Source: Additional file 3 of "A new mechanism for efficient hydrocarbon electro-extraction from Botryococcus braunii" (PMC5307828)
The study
B. braunii (race B, strain NIES836) grows as floating colonies of cells held in an extracellular matrix of hydrocarbons and polysaccharides. The authors apply trains of 80-nanosecond pulsed electric fields to colonies and test what this does to the cells and the matrix, by microscopy and by measurements on treated suspensions.

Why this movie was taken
It is captioned as the sham-treated control, to be compared with a movie of a pulsed colony. The file number matches this caption, but nothing printed in the frames confirms the treatment. It appears to be colour transmitted-light microscopy, with no fluorescent marker evident, in a single panel. The paper describes a chamber made of a slide, a cover glass and two copper electrodes 0.9 mm apart for real-time viewing; that the control used the same chamber is assumed. The frame interval and total duration are not stated. The printed scale bar is 100 µm; whether it holds for every frame is unsure.

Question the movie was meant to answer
What, if anything, happens over time to the colony, its cells and its matrix when no pulses are applied?

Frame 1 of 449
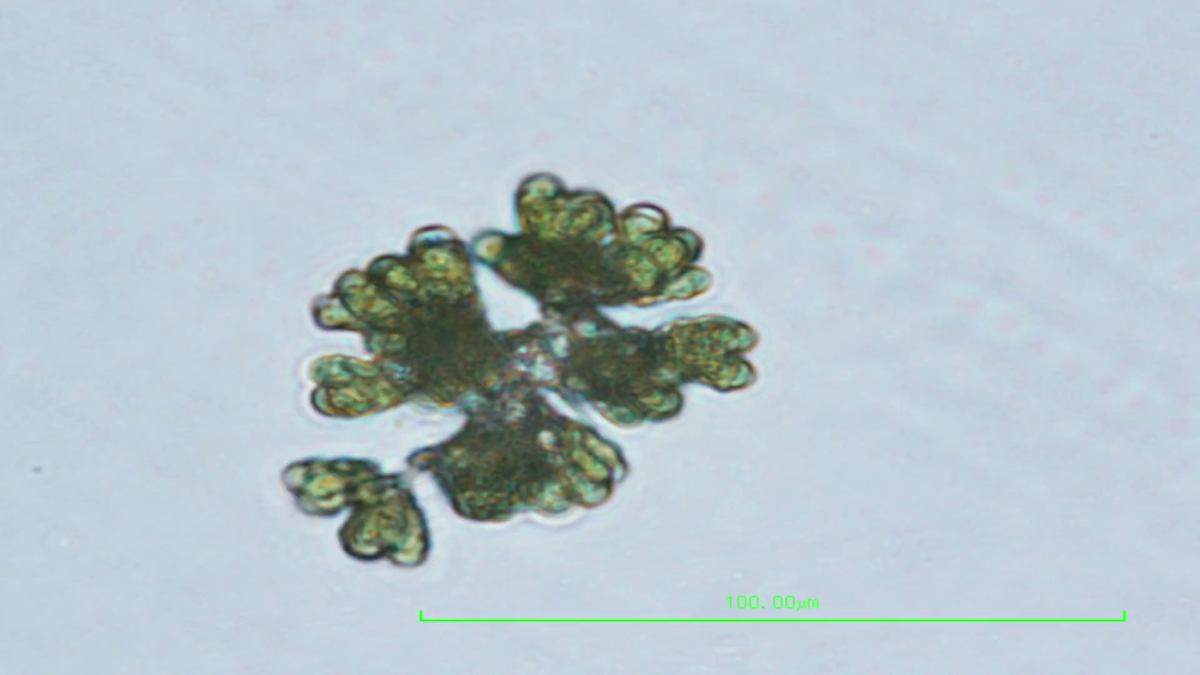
This small *Botryococcus braunii* colony is a set of cell clusters held together by the matrix its own cells secreted. In race B, cells make triterpene hydrocarbons, mainly botryococcenes, and export most of them into a cross-linked hydrocarbon network between the cells, with a polysaccharide sheath outside. Daughter cells stay in the mother's matrix after division, so the colony grows as radiating lobes.

The colony looks intact, about 65-70 µm across if the scale bar holds. Four main lobes meet at a pale, pigment-poor centre, probably matrix linking the clusters, and a smaller cluster is tethered to the lower lobe by a thin strand. Cells at the rim sit side by side, filled with chloroplast pigment, while the lobe interiors look darker, most likely because cells overlap there. Clear domes cap a few rim cells; these may be matrix cups or wall layers that the protoplast does not fill. A small refractile body in the lower lobe could be an oil droplet, but nothing here identifies it.

Pulsed fields could permeabilise membranes or disturb the matrix. This sham control asks whether the colony sheds oil, swells, loses pigment or breaks apart unprovoked. No oil or matrix is visibly escaping at the start, though a transparent sheath could go unseen, and one frame cannot establish viability.

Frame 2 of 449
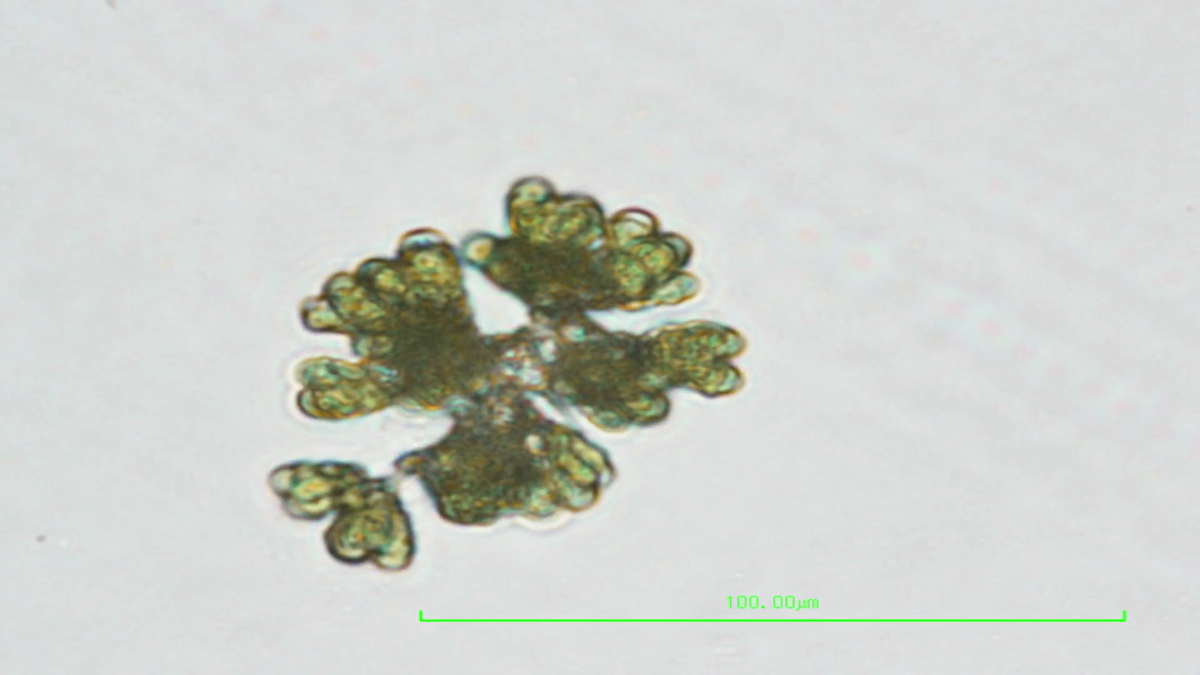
The colony stays structurally unchanged over this interval, as expected for living clusters held by an elastic, cross-linked matrix with no pulse acting on them. All four lobes, the pale centre and the smaller cluster shift together by about 2 µm (if the scale bar holds), with no visible change in their spacing. *B. braunii* has no flagella, so this is passive drift or a small movement of the chamber or stage. The tethered cluster keeps its distance from the lower lobe, which fits a real link, but a shift of the whole field would look the same.

The rim cells keep their outlines, and the clear domes and the refractile body persist. I see no swelling and no new droplets leaving the matrix. The cells' slightly altered tint is not evidence of pigment loss, because the cell-free medium changes too, pointing to illumination or white balance. With the frame interval unknown, this shows only short-term stability so far.

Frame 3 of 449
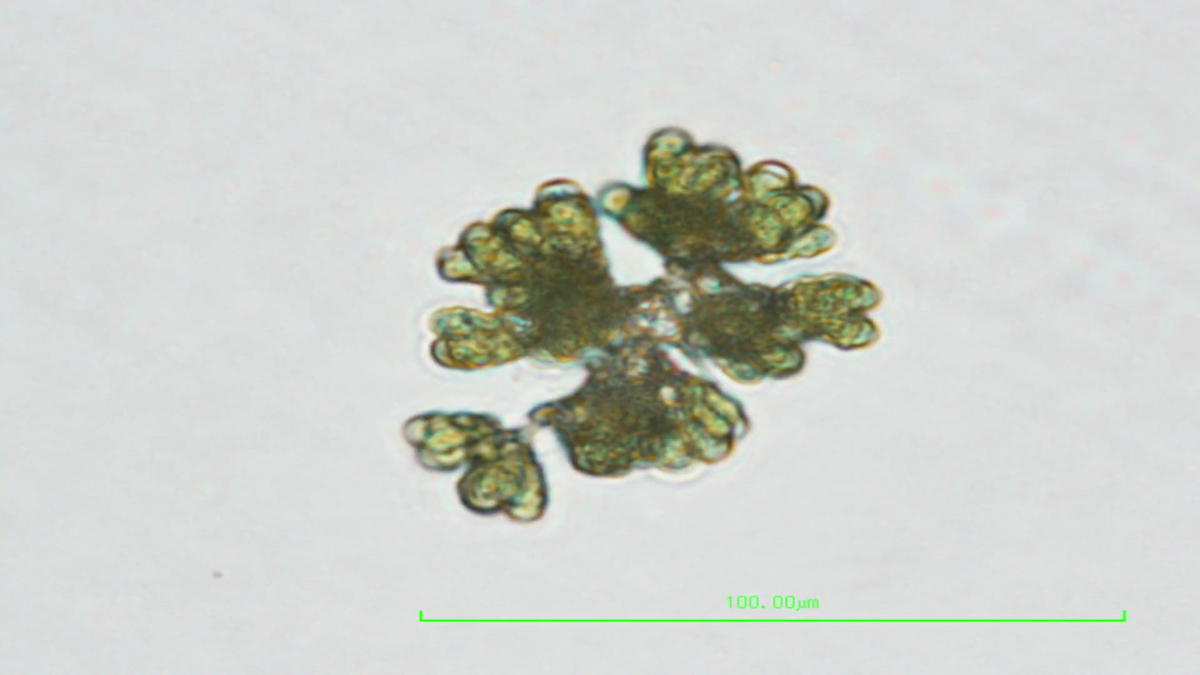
The colony keeps its place on its support while the whole field shifts about 20 µm (if the scale bar holds), so this is almost certainly a stage movement and not travel by the alga, which has no flagella. All the lobes and the tethered cluster move by nearly the same distance and direction without rotation, and faint marks elsewhere in the field shift by the same amount. A small speck in the medium, if it is the same one in both frames, does more: once the common shift is taken off, it has still gone about 13 µm past the colony. The medium is therefore probably flowing past a colony that rests on, or lightly sticks to, the glass. The tethered cluster keeps its place in that flow, which fits a real matrix link but also contact with the glass.

The matrix joints show no stretching. The gaps between lobes, the pale centre, the clear domes and the refractile body all persist, and cell outlines are unchanged. No oil visibly escapes. Displacement alone is therefore not a sign of damage and must be discounted when judging a pulsed colony.

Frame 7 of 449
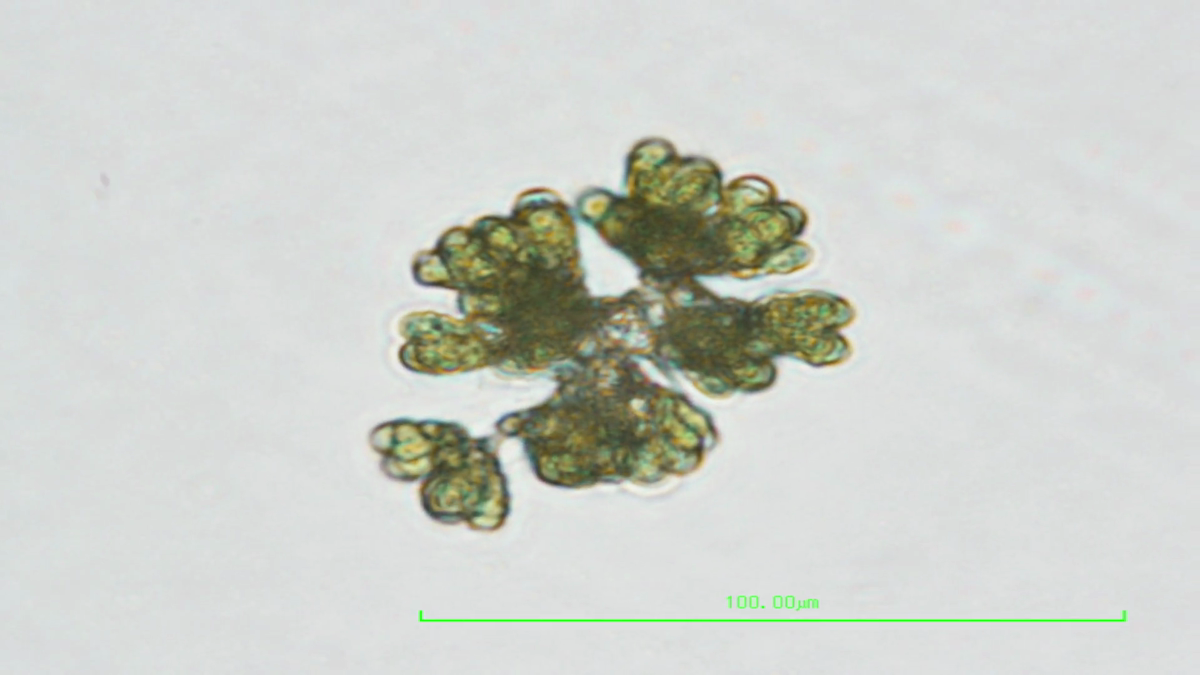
The colony stays one connected body and now turns slightly. The tethered cluster moves about 5 µm, the lower lobe about 4 µm (if the scale bar holds) and the uppermost cells only about 3 µm, a difference that builds gradually. A turn of about two degrees is the likeliest reading, because the gaps between lobes barely change. The cluster and the lobe beside it keep nearly the same spacing through this uneven motion, which modestly strengthens the case for a real matrix link.

Faint background marks shift about 4 µm, as much as the colony does, so nearly all of the drift belongs to the whole field and only the small turn is the colony's own. A speck, by contrast, crosses the medium at roughly 10 µm or more per frame, which suggests flow past a colony resting on the glass, or swimming if it is a microbe.

Cell outlines, pigment, clear domes and the refractile body persist, with no visible swelling or oil release. Unpulsed colonies can therefore reorient without damage.

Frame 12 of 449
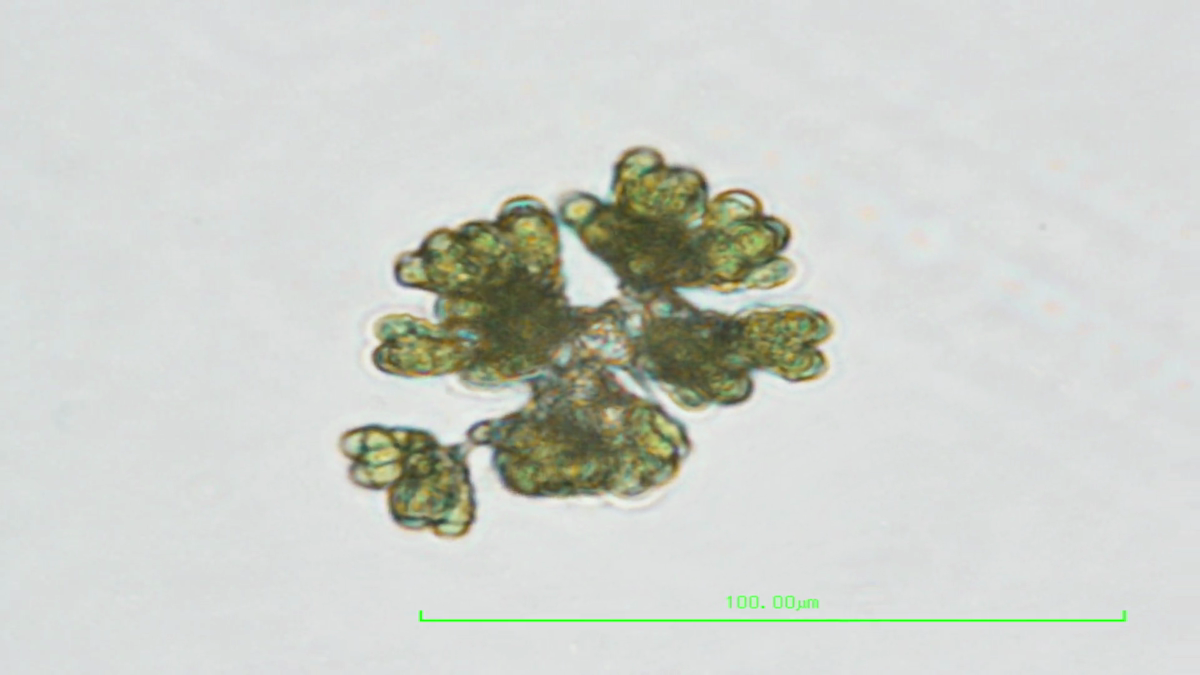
The colony keeps turning and drifting as a nearly rigid body, so its matrix is still holding the lobes together while the medium moves past. The tethered cluster travels about 4 µm (if the scale bar holds) and the uppermost cells about 2.5 µm, at a steady pace, which fits a further turn of about two degrees. Background marks shift the same way, so part of this is still whole-field motion.

Two specks on opposite sides of the colony travel in broadly the same direction at similar speed, many times faster than the colony. That favours flow over the swimming microbe suggested earlier. The colony probably lags because it rests near or lightly sticks to the glass, though the specks may lie at another depth.

A pale outline beside the left-hand lobe shows a little more clearly, probably clear matrix or an optical fringe revealed by tilt or focus; nothing spreads from it as released oil would. The thin strand and pigmented cells remain intact.

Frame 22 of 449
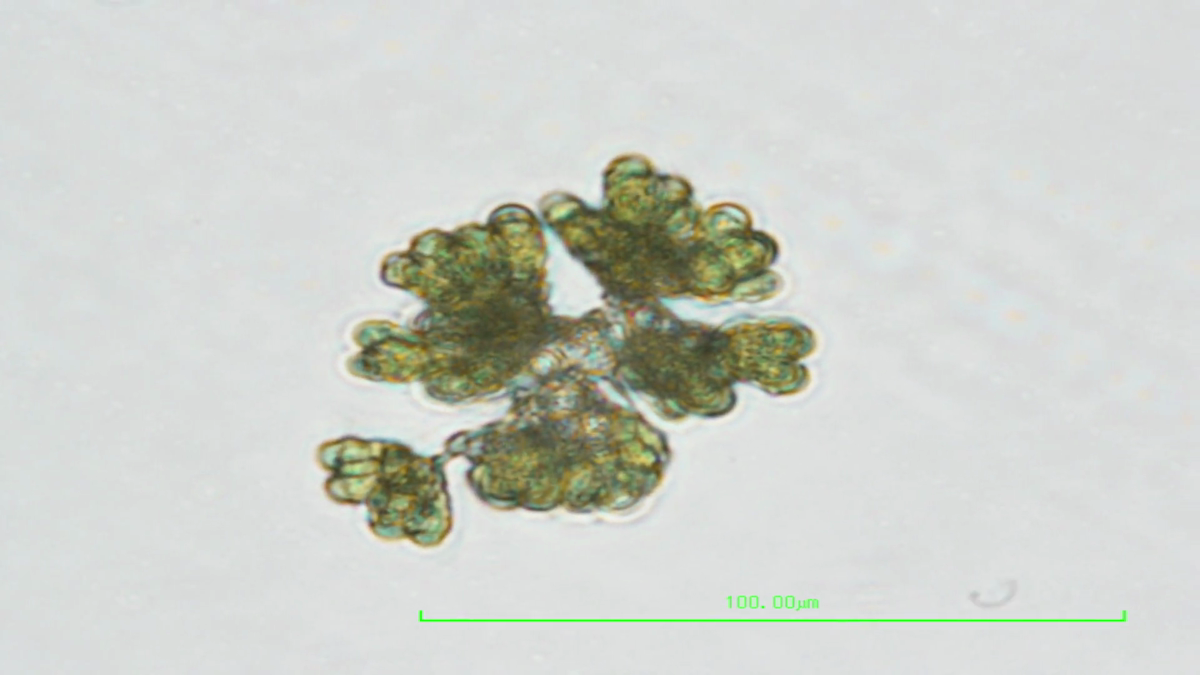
The colony is beginning to spread as well as turn, and its matrix lets the clusters ease apart without separating. The spacing between clusters grows by about 2% along every direction, while the colony turns by only about one degree. The spread is small, but a rigid roll would lengthen the colony along one axis only, so gentle settling or flattening against the glass is the likelier cause, with some tilt or refocusing on top. Cells along the lower flank of the left-hand lobe come gradually into clearer view, and a small cell of the uppermost lobe now meets or overlaps the domed cell of its neighbour. The pale outline noted at frame 12 is therefore likelier the edge of these cells or their sheath than something new.

A thin curved body enters the field and passes the colony at roughly 15-20 µm per frame (if the scale bar holds), bowing around it. That fits flow diverted by the colony, though swimming is possible. It came from outside, so the colony did not shed it.

The strand to the tethered cluster holds, with no visible pigment loss or oil escape.

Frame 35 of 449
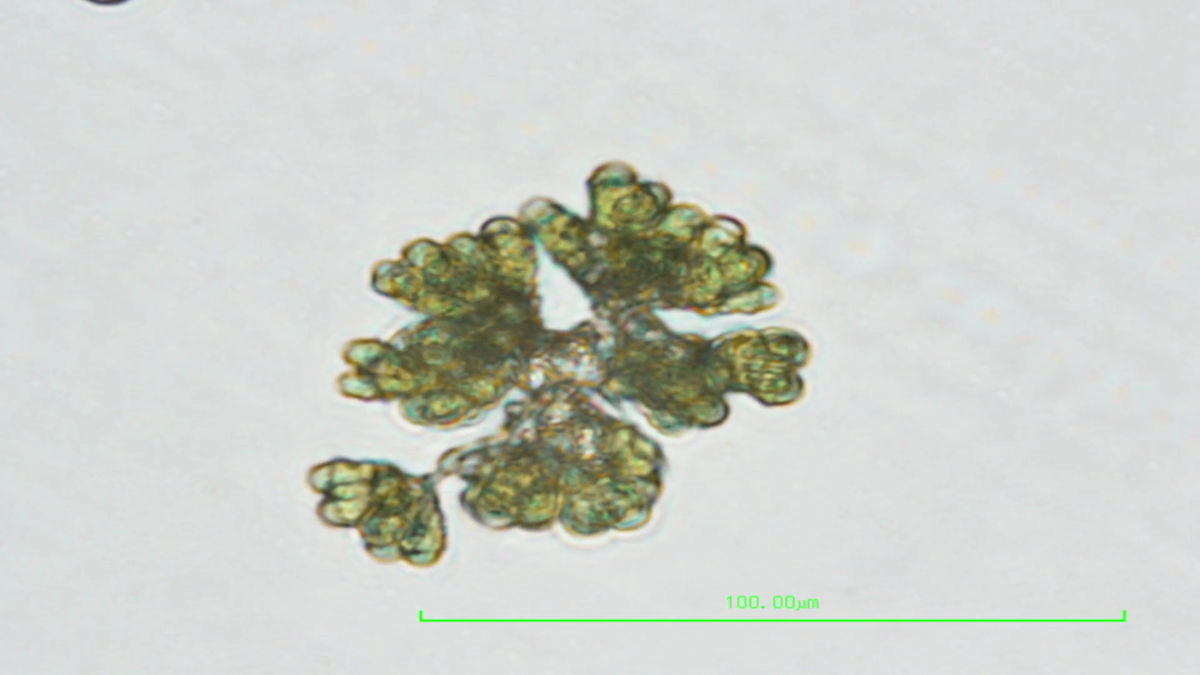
The colony keeps spreading slowly while its matrix holds the lobes together. The tethered cluster and lower lobe move about 3 µm (if the scale bar holds), mostly away from the uppermost lobe, which follows less far in that direction. The lower part of the left-hand lobe also travels further than its upper part. Overall the cluster spacing grows about 3-4% along one axis and 1-2% across it, so the lobes are easing apart in both directions. Slight flattening of a three-dimensional colony fits this best; a continuing tilt could explain why one axis gains more. Individual cells show no clear enlargement, so swelling is unlikely.

Cell boundaries in the uppermost and lower lobes and the grainy pale centre sharpen late and rather abruptly. Such a colony-wide change is probably mostly a change of focal plane, so it does not show the matrix roughening or cells separating.

The strand holds, pigment stays within the cells, and no oil visibly emerges. A dark-rimmed body appears at the field edge, well away from the colony and separate from it; it could be another colony or a bubble, and nothing suggests it was shed.

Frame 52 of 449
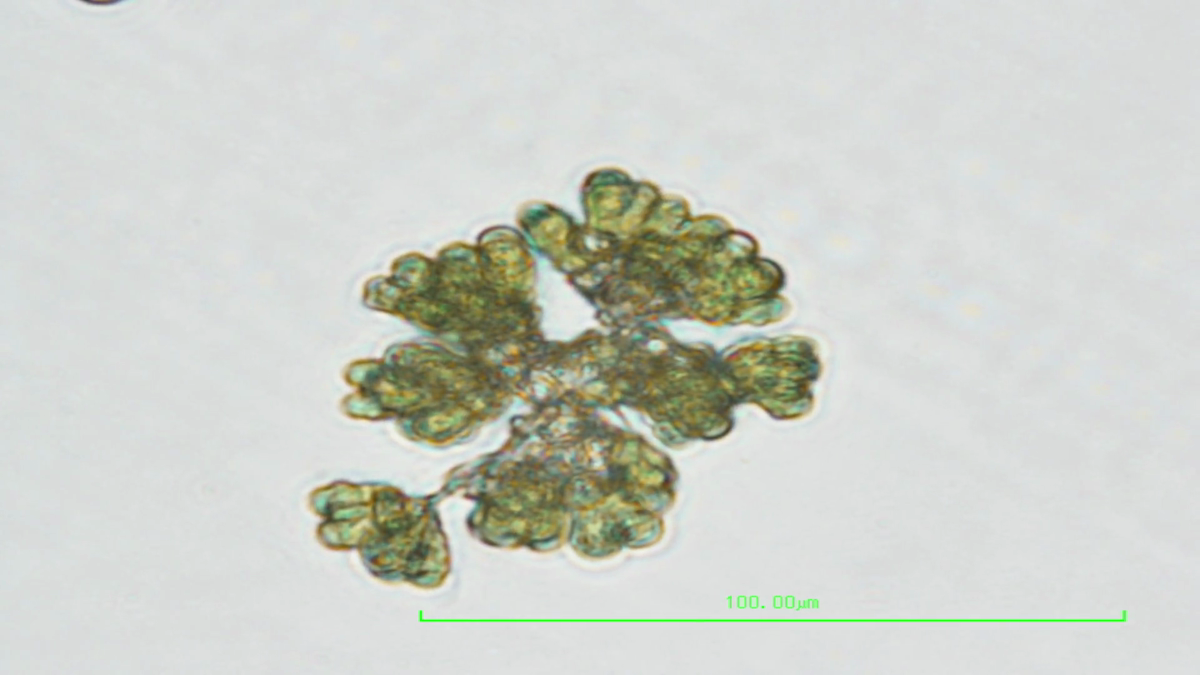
The colony is opening out, showing that its matrix carries more separate cell clusters than were first visible. The left-hand lobe gradually resolves into two clusters joined near the pale centre, so frame 1's count of four main lobes should be five. The lower lobe and tethered cluster move about 3 µm (if the scale bar holds) but the uppermost cells only about 1 µm. Cluster spacing grows about 5% along one axis and 3% along the other, again in both directions. The tethered cluster keeps its size, which argues against cell swelling. Lobes flexing apart as the colony settles or is pressed on the glass is the likeliest cause, and a tilt alone would not widen both axes.

A bright, round spot sharpens in the right-hand lobe and stays there. It could be trapped oil or a clear matrix pocket brought into focus or uncovered as the cells spread; it is not visible release. The grainy neck of the uppermost lobe also clears, while the strand and cell pigment persist.

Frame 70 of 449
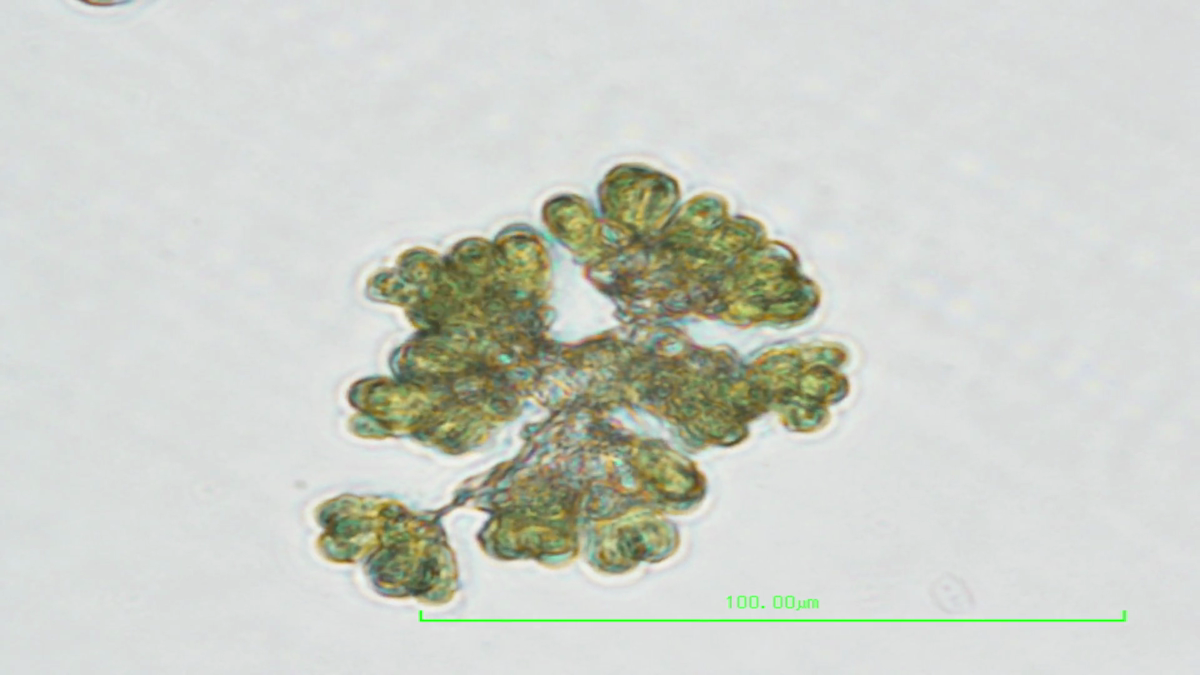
The colony goes on opening out, and its matrix flexes at the joints while still holding the clusters together. The right-hand lobe tip and upper right cells travel about 4-5 µm (if the scale bar holds), the uppermost cells about 3 µm, the left-hand clusters 1-2 µm and the field-edge body hardly at all. Cluster spacing grows by about 6% along one axis and 5% along the other, a nearly even spread that flattening explains better than rolling. The outer right-hand cluster gradually fans into separate rounded cells, while other cells come to fill the notch between the two left-hand clusters, as stacked cells pressed sideways would.

The bright spot in the right-hand lobe becomes a rounded, outlined profile, perhaps an empty matrix cup or droplet changing focus; it stays in place. A faint oval body drifts slowly nearby, under 1 µm per frame, possibly an empty wall or a microbe, with no visible origin in the colony. The strand looks slightly longer but unbroken, and no pigment or oil visibly escapes.

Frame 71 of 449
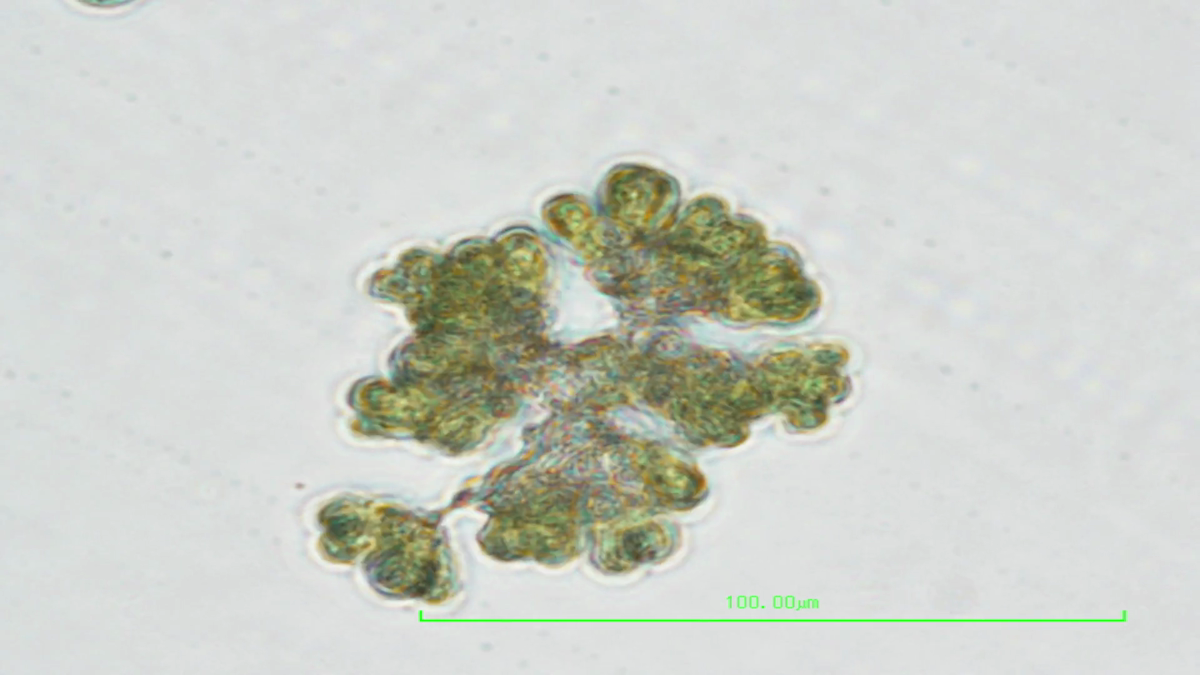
The colony itself almost certainly did not change here. The plane of focus did, possibly with a gap in the recording, because every structure alters within one frame while the lobes and tethered cluster stay within about 0.5 µm of their places (if the scale bar holds).

The bright profile in the right-hand lobe turns into a dull ring, and small bright spots in the lower lobe and near the centre fade together. Oil droplets or matrix pockets would act as tiny lenses whose brightness depends on focus, so this does not show oil leaving, and the spot's changing look at frames 52 and 70 may also have been partly focal.

Fine specks appear throughout the medium, without clustering around the colony, so they are more likely particles or microbes newly in focus than shed material. The faint oval body vanishes, too abruptly for its earlier slow drift. The strand blurs but stays continuous, and the cells keep their outlines and pigment.

